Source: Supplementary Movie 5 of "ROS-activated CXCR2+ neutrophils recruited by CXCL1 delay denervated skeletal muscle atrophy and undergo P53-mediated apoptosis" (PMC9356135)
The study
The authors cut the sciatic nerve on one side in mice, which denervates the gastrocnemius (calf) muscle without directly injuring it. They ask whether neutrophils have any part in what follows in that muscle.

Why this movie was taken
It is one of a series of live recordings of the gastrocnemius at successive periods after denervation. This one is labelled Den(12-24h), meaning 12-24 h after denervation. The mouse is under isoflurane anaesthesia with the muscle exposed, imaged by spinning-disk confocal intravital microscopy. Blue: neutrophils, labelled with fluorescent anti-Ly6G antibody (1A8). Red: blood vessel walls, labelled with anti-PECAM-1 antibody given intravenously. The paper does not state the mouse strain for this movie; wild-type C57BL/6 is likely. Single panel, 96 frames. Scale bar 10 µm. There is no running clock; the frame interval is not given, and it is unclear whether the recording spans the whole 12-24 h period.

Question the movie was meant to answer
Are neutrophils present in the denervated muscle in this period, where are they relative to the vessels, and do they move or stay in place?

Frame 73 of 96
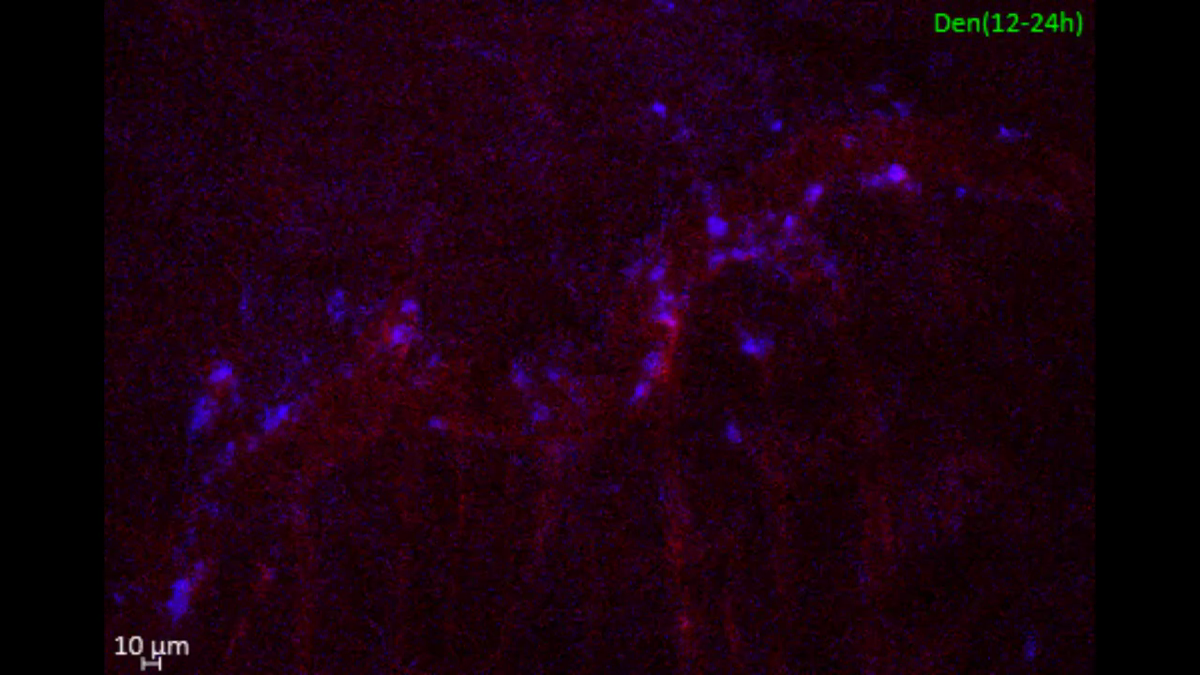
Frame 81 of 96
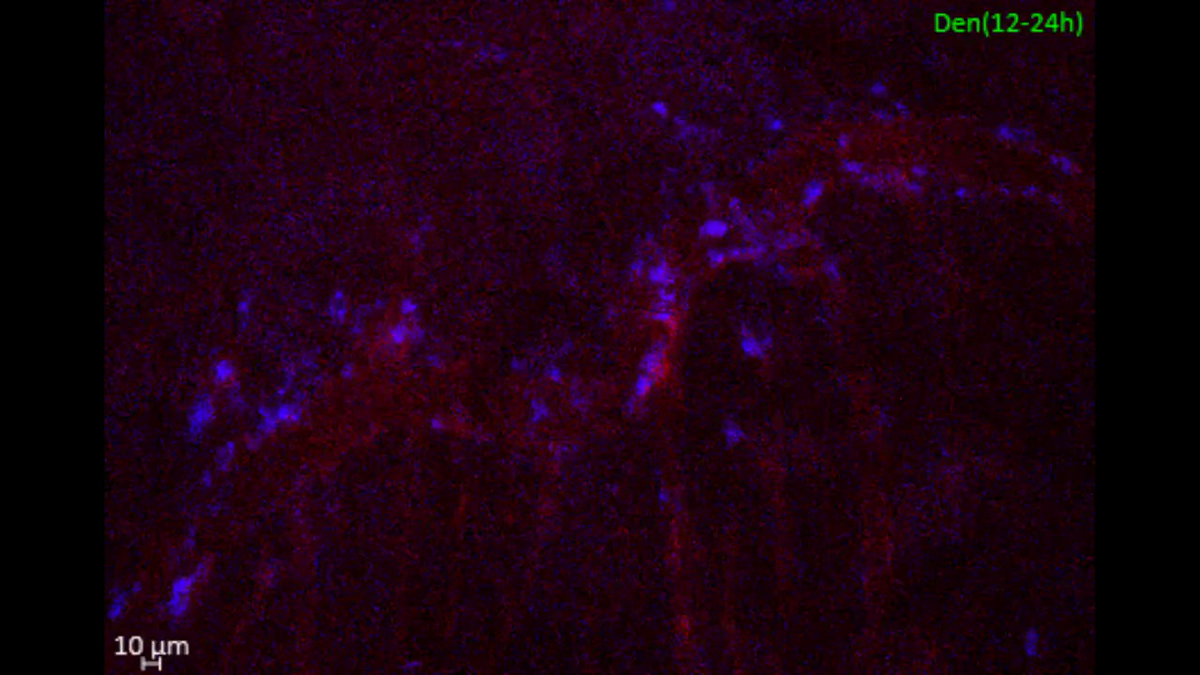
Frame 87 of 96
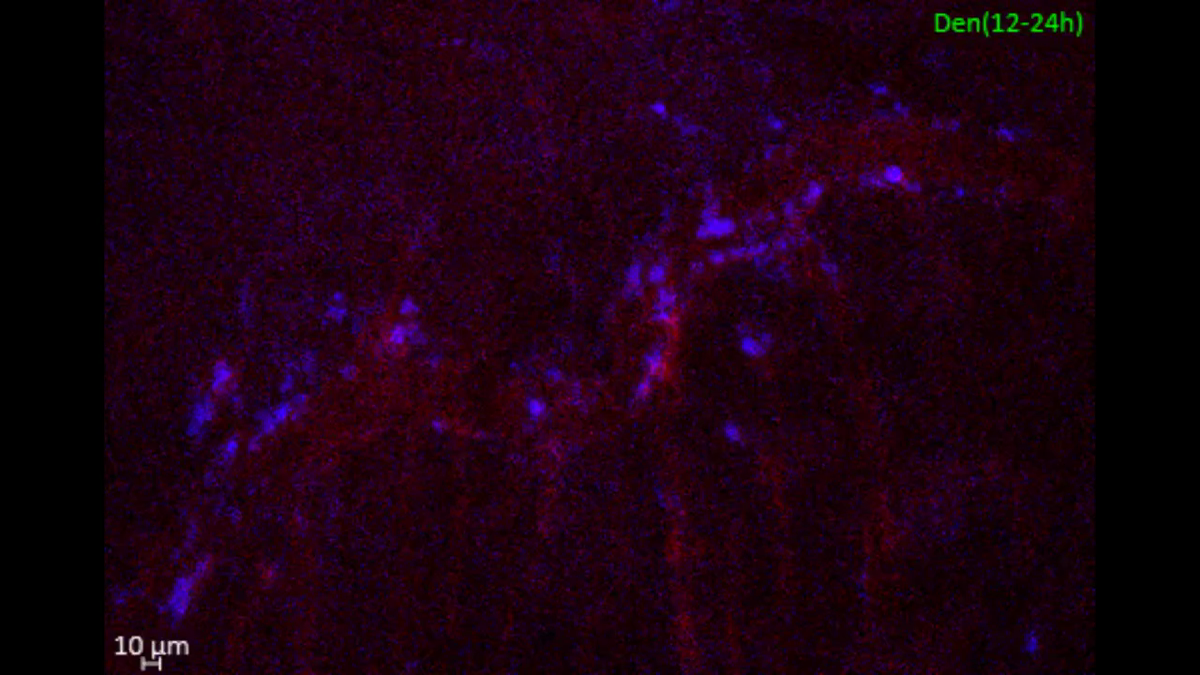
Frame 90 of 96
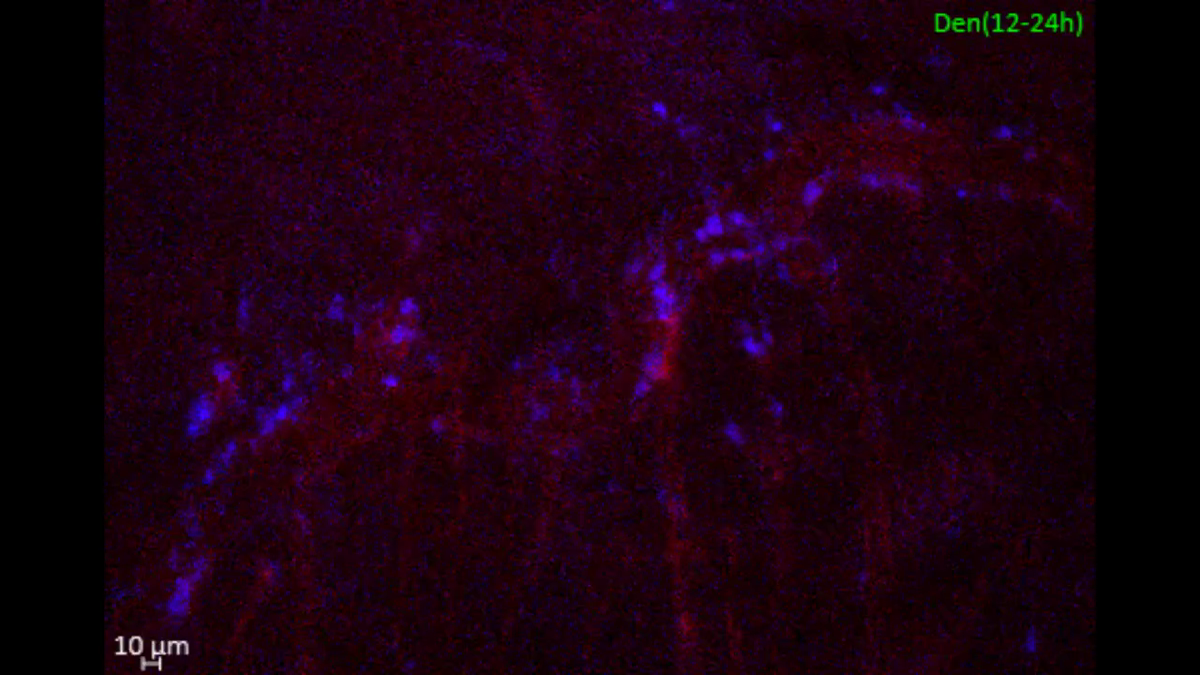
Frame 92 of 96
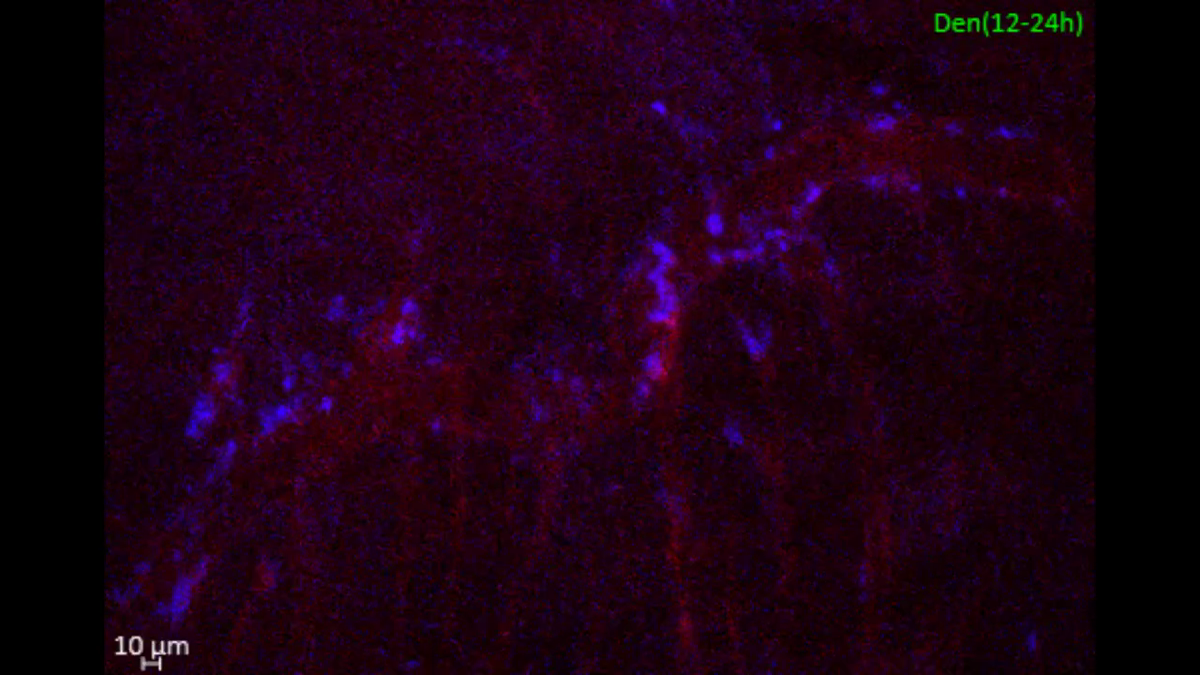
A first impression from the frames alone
The inner bend starts holding a neutrophil only in the last third of the movie. Seen: visitors on this inner-wall route crossed the site and left it in earlier passes (about frames 1-6, 44-47 and 58-61). After two bodies arrive at about frames 68-71, one bright compact body remains there to frame 96, while later visitors touch it, enlarge the group briefly and leave toward the vertical chain. The held body goes from rounded to flattened along the wall (about 77-87) to an upright oval (92-96). Known: in other inflamed venules, rolling neutrophils can convert to integrin-mediated arrest, and adherent cells can alter local flow and help tether others. Inference: either the site became more adhesive, or one unusually activated neutrophil arrived. That later visitors are not kept favours a difference between cells over a uniformly sticky patch. Replacement of the resident during a contact cannot be excluded.

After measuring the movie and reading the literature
One rolling neutrophil stops in a muscle vessel
In one recording of a mouse calf muscle 12-24 h after its nerve was cut, a wall spot that three or four neutrophils had passed without stopping becomes continuously occupied for the last 27 frames; similar stops were detected at other spots here and in three sister movies, so it looks like ordinary neutrophil arrest, with the cause untested.

Neutrophils entering from the right roll along the inner side of this bend towards the vertical chain. The first reader saw one spot, just above a row of held cells, begin to keep a neutrophil late in the movie. That is correct for the spot. Blue signal there is near background in frames 1-68 except for brief visits, rises at frames 69-70 and stays high in all 27 frames from 70 to 96. The neighbouring row is steady and the image does not drift.

The cause is untested: there is no integrin blockade, sham muscle, adhesion-molecule image, identity label or frame interval. Only 3-4 bodies crossed the spot before one was held, and a constant small chance of arrest explains that. The pass at 58-61 ran along the lower row and is not a trial. The argument that later visitors leaving points to a special cell fails, because they meet an occupied site; one also seems to linger around frames 88-90.

One resident cannot be followed. Signal rises from 40-44 to 62-67 as a second body joins, with no exit seen, so it may be a pair. At frame 76 an equal signal merges (64 plus 63 gives 120) and 57 remains after one leaves. Both shape changes follow contacts. Continuous occupancy is seen; continuous identity is not.

Is the switch special? The same scan for empty-then-held places recovers this event first and a second clear arrest in the same movie, held 70 frames, and finds arrivals in M3, M4 and M6, the M6 ones faint. The narrower pattern, visited briefly and then held, is less general: 6 of 10 usable comparison sites (4 of 4 in M4, 2 of 3 in M3, 0 of 2 in M6, 0 of 1 elsewhere in this movie). Many of those visits are single-frame peaks not checked by eye, and a stricter, less sensitive test found visits at only 2 of 9 sites. So arrest repeats in 3 of 4 movies opened, and the prior-visit pattern in 2 of 4. M1 cannot serve as a control. About 39 positions are lit throughout this movie, so the wall was retaining cells long before frame 67.

The paper says neutrophils rolled, crawled and accumulated; Figs 3, 4 and 8 carry no site history. Arrest of rolling leukocytes in muscle venules is routinely counted, CXCL1-driven arrest is described, and doublet-driven capture is known in vitro. I judge this an ordinary, well-seen arrest at one site; a wall change or a specially activated cell remains inference from one event.

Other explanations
1. Local change of the wall at about frame 69: about 10%. For: earlier crossings left in about one frame. Against: visitors at about 75-79 and 85-91 leave; only 3-4 earlier trials; the row 30 px away held cells throughout. No adhesion-molecule signal was imaged, so untested.
2. A differently activated cell as the dominant cause: about 15%, overlapping with the best explanation. For: one body stays while visitors leave. Against: the resident occupies the spot, so later visitors are not tested on the same wall, and their leaving does not discriminate cell from patch. Activation untested.
3. The body is a pair or a series of replaced cells: about 35% that at least one swap or fusion occurred; compatible with the best explanation. For: excess 40-44 becomes 62-67 as a second body joins with no exit seen; both shape changes follow contacts; at contact 1, 64+63 gave 120, then 57. Against: position holds within about 7 px and signal returns to 57-67. Occupancy of the SITE is seen; residence of one CELL is not.
4. Artefact (focus, drift, gain, display): under 2%.
5. Secondary capture by the nearby row or first arrival contributes: about 15%. The two arrivals touch at about frames 71-72; no chance control was run.

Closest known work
Nearest: PMC4010495 (opened, passages): intravital imaging of mouse quadriceps venules after exercise; rolling and adherent leukocytes rise at 3-24 h, adherent defined as stationary for at least 30 s. Same: rolling and arrest in stressed skeletal muscle. Differs: exercise, counts per venule. Left as new: only the frame-by-frame history of one site in denervated muscle, a descriptive detail.
PMC7080674 (opened, passages): CXCL1-driven firm arrest in cremaster venules, adherent cells up about 15-fold; LFA-1/ICAM-1 slow rolling to arrest. Same: plausible mechanism. Differs: superfused cremaster, knockouts.
PMC6008471 (opened, passages): microfluidic venule expansions; most adhesion driven by doublets or aggregates that nucleate secondary capture. Same: possible pair at arrival. Differs: in vitro.
PMC8437435 (opened, passages): preferred endothelial exit sites; transmigration, not luminal arrest.
PMC9692129, PMC4411303, PMC10503216: search listings only, not opened.
PMC9356135: source paper.

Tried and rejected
Drift, gain and frozen frames: rejected. Focus change: neighbouring row constant. Uniqueness of the switch: rejected by the same scan in main, M4, M3 and M6. A longest-run scan with an absolute threshold merged dim haze with cells and was replaced. The first visit counter was too insensitive; the replacement finds 3 of 4 target visits. Two of its 12 comparison sites, main (221,366) and M4 (737,418), had thresholds near or above the hold level and were set aside; main (221,366) also looks like a faint occupied site that brightens, not a clean arrival. M1 as negative control: rejected. Exit of the second arriving body: none seen, sampling too coarse to exclude it. No rate in seconds: frame interval not found.

